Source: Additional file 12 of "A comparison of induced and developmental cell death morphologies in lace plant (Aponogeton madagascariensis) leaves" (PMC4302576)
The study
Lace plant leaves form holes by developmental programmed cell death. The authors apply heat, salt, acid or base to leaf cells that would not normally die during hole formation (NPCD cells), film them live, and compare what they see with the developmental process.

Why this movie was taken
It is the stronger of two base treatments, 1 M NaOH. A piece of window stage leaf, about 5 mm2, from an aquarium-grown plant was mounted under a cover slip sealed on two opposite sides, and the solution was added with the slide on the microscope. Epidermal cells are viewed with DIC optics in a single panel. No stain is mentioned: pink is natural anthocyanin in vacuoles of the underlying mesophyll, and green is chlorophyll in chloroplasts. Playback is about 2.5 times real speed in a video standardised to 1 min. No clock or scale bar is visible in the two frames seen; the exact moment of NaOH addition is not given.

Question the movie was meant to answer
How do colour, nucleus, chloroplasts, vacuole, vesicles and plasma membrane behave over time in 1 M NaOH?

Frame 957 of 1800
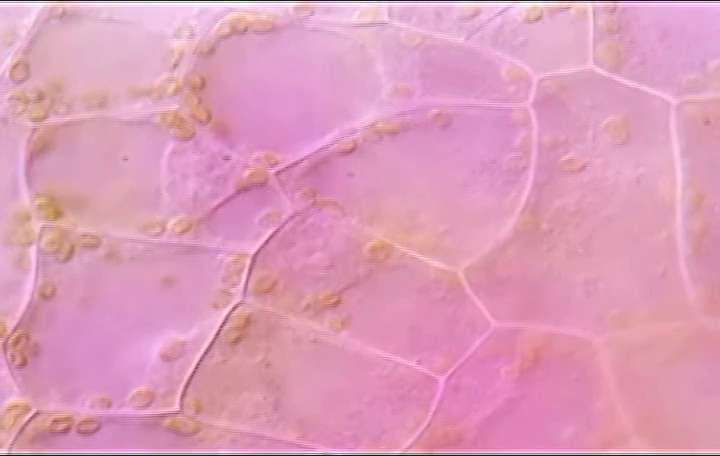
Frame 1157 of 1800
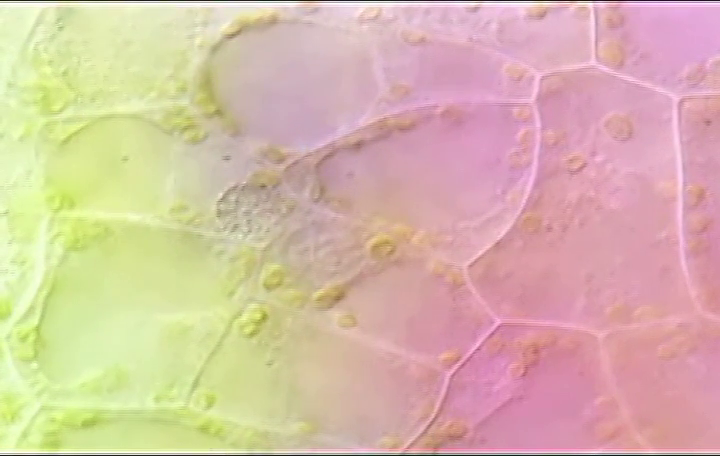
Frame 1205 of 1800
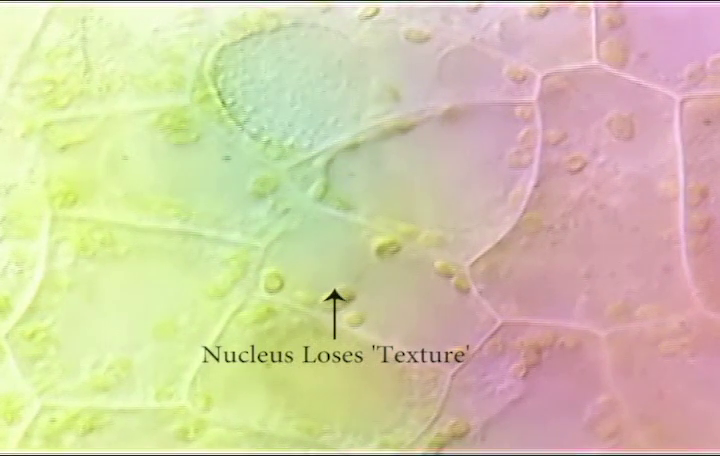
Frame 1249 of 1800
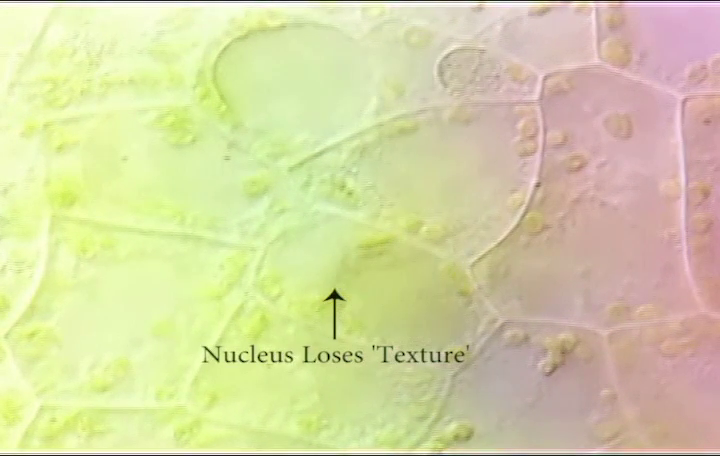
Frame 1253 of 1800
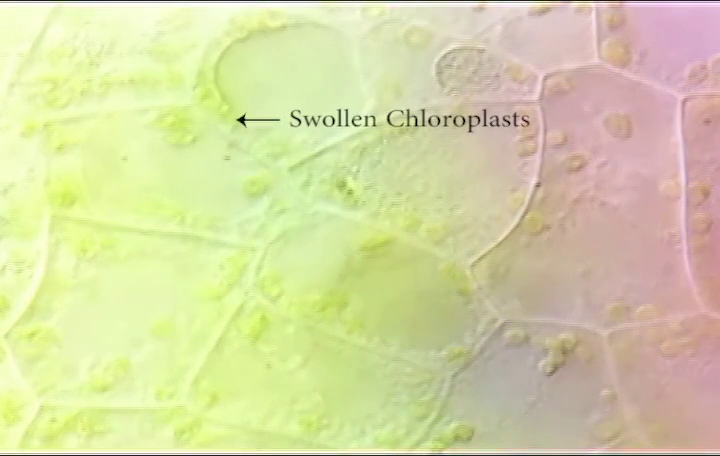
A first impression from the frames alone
In each cell the nucleus dissolves seconds before that cell's own vacuole precipitates. Seen, using the notes' timings: the left probable nucleus loses texture near frame 1081 and a granular mass appears beside it by 1157. The central nucleus is smooth by about 1205, and the rest of the same walled cell is granular at 1232. The lower nucleus goes near 1231, and its vacuole is granular at 1283. The order is therefore the same in two clear cells and one probable cell, with a lag of a few seconds. Inference: base crosses the plasma membrane and destroys cytoplasm and nucleus first, while the tonoplast holds briefly as a second barrier. The notes treat these events separately and do not draw out a cell-by-cell sequence. It would make nuclear loss the earlier marker of death and vacuolar precipitation a marker of tonoplast failure.

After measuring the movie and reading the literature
Nucleus fades before the vacuole turns grainy
In one film of strong base sweeping across a lace plant leaf, the nucleus or the cytoplasm around it turned smooth about one and a half to three and a half seconds before the vacuole filled with grains in all five cells that could be scored, including two where it lay farther from the incoming base.

What could not be tested comes first: there is one film of 1 M NaOH, no pH or membrane reporter, and no nuclear marker. The sequence is seen; its cause is inferred.

As the base sweeps from left to right, 5 of 5 cells I could score lost the texture of the nucleus, or of the cytoplasm around it, before their own vacuole became granular. Half-loss came at frames 1087, 1087, 1138, 1183 and 1225; the vacuole began to granulate at 1117, 1111, 1177, 1222 and 1261. At about 2.5x playback the lag is 2 to 3.5 seconds, or from 1.5 seconds if first visible grains are used. Vacuole texture was near baseline at nuclear loss in all five.

The obvious objection is that the part nearer the base changes first. In both cells where the nucleus lies on the far side of its vacuole, it still fades first. In the left cell, position alone would put the nucleus about 33 frames after the vacuole; it came 30 before. No splice or focus jump falls in this window. One uncounted cell fits less well: cytoplasm beyond the upper round vacuole passed half-loss near 1185 but finished fading only after that vacuole granulated at 1201.

One detail needs correcting. The granular mass near 1157 is a second, smaller vacuole of the left cell; the main one had granulated from 1117.

The best explanation is that base clears the cytoplasm, nucleus included, while the tonoplast delays its entry to the vacuole. Slow titration of a buffered vacuole predicts the same order and cannot be separated here. Nor is the nucleus special, since nearby cytoplasm clears too, and DIC cannot tell dissolution from loss of contrast.

The claim that precipitation marks tonoplast failure does not hold. Grains form in a still outlined vacuole and vanish abruptly 15 to 45 frames later, which looks like the actual collapse. The paper likewise puts precipitates before collapse.

None of three other films allows the order to be scored. The paper already reports nuclei disappearing and precipitates appearing immediately before collapse, without ordering them in what I read; its Fig 4G,H shows only before and after. A leaky plasma membrane with a vacuole that still excludes dye is known in dying rice cells. In developmental lace plant death, nuclear shrinkage follows tonoplast rupture. What remains new is a measured sequence of two events the authors had noted: real, but modest.

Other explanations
1. Order only reflects position relative to the front: contradicted in 2 of 2 far-side cells. Under 5% as the whole explanation. The upper cell's slow far-side cytoplasm suggests position still contributes to timing.
2. No special tonoplast barrier: the large acidic, buffered vacuole simply takes longer to reach the pH at which something precipitates, while thin cytoplasm changes at once. For: it predicts the same order, and the front-side edge granulates first in the lower-left cell. Against, weakly: the small second vacuole lagged longest (1087 to 1141), opposite to a simple volume effect, though it also lies deeper from the front. About 30%; it may act together with the barrier and this film cannot separate them.
3. Texture loss is index matching or swelling, not nuclear breakdown. Global defocus is excluded, because neighbouring cells stay textured. It leaves the order intact but not the word 'dissolves'. About 30% as a qualifier on any of the above.
4. Active programmed death: unlikely in seconds in 1 M NaOH (established knowledge). Under 3%.

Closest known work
Nearest on the events: PMC4302576 (source, opened): same cells, both events placed before tonoplast collapse; no within-cell order or lag in what I read.
Nearest on the mechanism: PMC4802709 (opened): damaged or invaded rice sheath cells often contained a PI-stained nucleus and failed to plasmolyse while fluorescein was still excluded from the vacuole, i.e. a leaky plasma membrane with the vacuole still separate. Differs in cause, timescale and dyes.
PMC3466136 (opened): developmental death in lace plant, where nuclear shrinkage and plasma membrane collapse follow tonoplast rupture (nuclear DNA fragmentation is earlier).
PMC1087855 (opened): wound-induced nuclear contraction and leakage; no base or vacuolar precipitation in the passages read.
PMC6963288, PMC5387179 (abstracts only): anthocyanin vacuoles and inclusions.
Left as new: only the measured within-cell order and lag (5 of 5 cells, one film), its persistence in 2 of 2 far-side nuclei, and separate granulation of two vacuoles in one cell.

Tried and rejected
Position-only order: contradicted by both far-side cells. Global defocus, drift or a splice: no jump in the event window. First texture regions for the central cell were contaminated by the caption and redrawn. A half-drop threshold from frame 1030 gave 1198 for the lower nucleus because of slow drift; a local baseline gives 1225, and the order holds either way. An early threshold gave 1096 for the lower-left vacuole, probably tonoplast border moving through the region; grains are not visible until 1105-1108, and even 1096 is after 1087. The granular patch as a counterexample in the central cell: rejected, since the wall pattern puts it in the left cell. Upper and right-hand cells were measured but not counted, having no clear nucleus; the upper cell is the least supportive. Literature searches on alkaline killing, tonoplast barrier, alkaline nuclear swelling and vacuolar precipitation found no direct match; older botanical literature is poorly covered.

